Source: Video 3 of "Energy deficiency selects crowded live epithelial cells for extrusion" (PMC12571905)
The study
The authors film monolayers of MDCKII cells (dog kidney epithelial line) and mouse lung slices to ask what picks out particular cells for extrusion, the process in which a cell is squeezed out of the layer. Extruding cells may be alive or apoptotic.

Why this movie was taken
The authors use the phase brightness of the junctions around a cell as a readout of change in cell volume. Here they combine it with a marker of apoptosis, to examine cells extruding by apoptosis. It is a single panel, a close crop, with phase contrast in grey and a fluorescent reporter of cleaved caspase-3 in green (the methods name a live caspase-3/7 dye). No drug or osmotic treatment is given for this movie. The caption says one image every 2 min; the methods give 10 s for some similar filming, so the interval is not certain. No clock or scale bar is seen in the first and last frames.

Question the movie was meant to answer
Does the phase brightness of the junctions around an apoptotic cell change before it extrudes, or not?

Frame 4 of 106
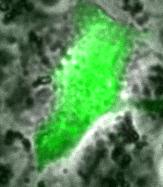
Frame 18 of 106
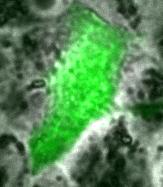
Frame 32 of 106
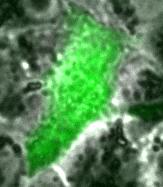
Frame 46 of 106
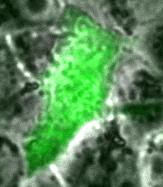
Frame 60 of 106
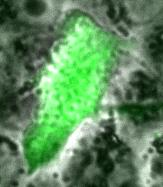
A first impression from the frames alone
Separate neighbour borders light up in sequence, then fade nearly together as the dying cell starts to change. The sampled frames show the border below the lower tip sharpening first (about frames 16-18). Bright patches beyond the corner and a spot beyond the opposite flank follow (about 25-28), and the spot becomes a beaded line by about 40-46. Fine parallel streaks also appear beside the upper edge around 31-43. The two sharp lines are nearly gone by about 55, when the dying cell's body is turning phase-bright. These borders do not touch one another, so the order suggests something spreading through the sheet. Inference: neighbours briefly lose volume or open clefts (an ion or ATP signal from the dying cell, or a redistribution of fluid or tension) while the dying cell shows no ring. The lightening readout would then be non-autonomous in apoptosis. Slow tilt or focus drift is the main alternative.

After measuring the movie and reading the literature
Neighbour borders brighten briefly beside a dying cell
In the one movie of a dying kidney cell, several borders around its healthy neighbours brighten one after another and fade again, but the timing does not follow distance from the dying cell, and a slow change of focus cannot be excluded.

This rests on one apoptotic cell in one movie. No z-stack, volume marker or second apoptotic movie is available, and the one available test of a spreading signal came out against it.

The paper's readout is that borders around a live cell flash bright in phase contrast before it is squeezed out, and that apoptotic cells rarely show this. The first reader saw borders among the neighbours of a dying cell brightening in turn.

That brightening is there. After drift correction, 4 of 4 border regions rise by 45-105 grey levels: below the tip at frame 19, near corner at 25, far patches at 28, opposite flank at 32. The strips show sharp lines. Only 2 of 4 fade together, at 49-53; the corner patches fade at 42-47. The borders look like sides of two neighbours rather than unrelated places, and 7 of 34 bright patches lie in or at the dying cell itself.

A spreading signal is not shown. The tip border and flank line lie 14 and 17 pixels from the dying cell yet differ by 13 frames, and a patch 57 pixels away comes between them. Brightening time does not correlate with distance.

Focus remains a serious rival. The stage drifts, whole-frame sharpness follows the event, some patches away from the lines change texture then, and at one threshold the right side peaks first. Other patches show no pulse, and a plane explains little. Video 4, without a labelled dying cell, has bright transients at comparable density, though granules inflate that count; Video 6 has few.

Video 2 is the useful comparison. Around one live extruding cell, beaded bright lines also appear on borders beyond its ring. Those 45-80 pixels out rise one frame later and fade sooner, with nearly flat non-border texture. That event is abrupt and ringed, unlike the slow, patchy one here, so it lends plausibility, not proof.

The passages I read do not describe neighbour borders in apoptosis. Extended Data Fig. 2A, an apoptotic example I could not match to this cell, shows borders brighter across the field at 42' than at 0' or 72'. The authors told referees that after UV all cells seem to pull apart. Actin responses and ERK waves in neighbours are known.

My ranking is inference: local border change 45%, focus or tilt 38%, a signal from the dying cell 15%. Z-stacks with an extracellular dye in the uncropped field would decide.

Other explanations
1. Slow focus drift or a tilted sheet passing through focus, about 38%. FOR: the stage drifts laterally and jumps once; whole-frame sharpness rises from 6.3 to 7.2 by frame 37 and returns to about 6.45 by 52-55 (the lines themselves contribute); transient darkening is scattered over the dying cell and neighbours, 74 patches, median extremum frame 33; texture in the top round body and the lower-right cell dips around frames 34-40 and recovers; peak time correlates with horizontal position at the stricter threshold (rho -0.39, p 0.024; half-fall rho -0.38, p 0.025), right side first. AGAINST: that trend is lost at the lower threshold (p 0.08, 0.19); a plane explains only 4-12% of timing variance (permutation p 0.12-0.46); a dark-rimmed particle changes appearance over frames 22-46 but does not return; several patches show no pulse.
2. A signal from the apoptotic cell (ion, ATP, tension) making neighbours shrink, about 15%. FOR: borders fade as the body turns phase-bright; in one live extrusion (Video 2) lightening does extend beyond the extruding cell. AGAINST: onset against distance from the dying cell is lower tip 13.6 px frame 19, flank line 16.6 px frame 32 (30), near corner 18.4 px frame 25, far corner 57.5 px frame 28; no significant correlation of brightening with distance. One cell only.
3. Compression, saturation or a splice: unlikely, about 2%.

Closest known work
NEAREST: PMC12571905 (source, opened in passages): junctional lightening around a live cell before extrusion, same cells and readout. What is left as new: similar brightening on neighbours' borders beside one apoptotic cell, shown in the movie but not described in the passages read; its cause is untested.
PMC7810754 (opened in passages): neighbours of apoptotic MDCK cells extend basal lamellipodia and partial actin cables, with Rac/Cdc42 sensor signal rising with caspase-3. Same setting; differs in measuring actin and edge movement at the dying cell's border, not phase brightness between neighbours.
PMC9499537 (opened in passages): ERK waves and cell movement spreading outward from apoptotic cells in human colon monolayers. Same idea of a spreading response; differs in tissue, reporter and range, and has an outward spread not seen here.
PMC11308913 (abstract only): quantifying apoptosis-induced ERK waves in MCF10A; no border readout in the abstract.
Calcium waves near extruding cells are cited by a referee; those papers were not opened.

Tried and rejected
- Planar tilt fit to peak, half-rise and half-fall: not significant. A left-right trend is significant at the stricter threshold only, without correction for the many tests.
- Correlation of brightening time with distance from the dying cell: not significant. Transient darkening correlated overall (peak and half-rise rho 0.44) but not outside the cell (peak rho 0.06).
- Pixel-fraction metric across movies: main 8-9%, Video 4 9-17% at full rate and 27-31% subsampled, Video 2 7% before and up to 47% around the ring, Video 6 0.2-3%. It finds the known ring but also counts moving granules, so it discriminates poorly. Video 6 being low goes against such transients being universal.
- Matching Extended Data Fig. 2A to Video 3: failed.
- Video 5 (hypertonic): no sheet-wide bright borders in the spaced frames viewed; not measured.
- Frame interval: Video 2's clock advances about 1 min per frame although its caption says 2 min, so Video 3 is kept in frames.

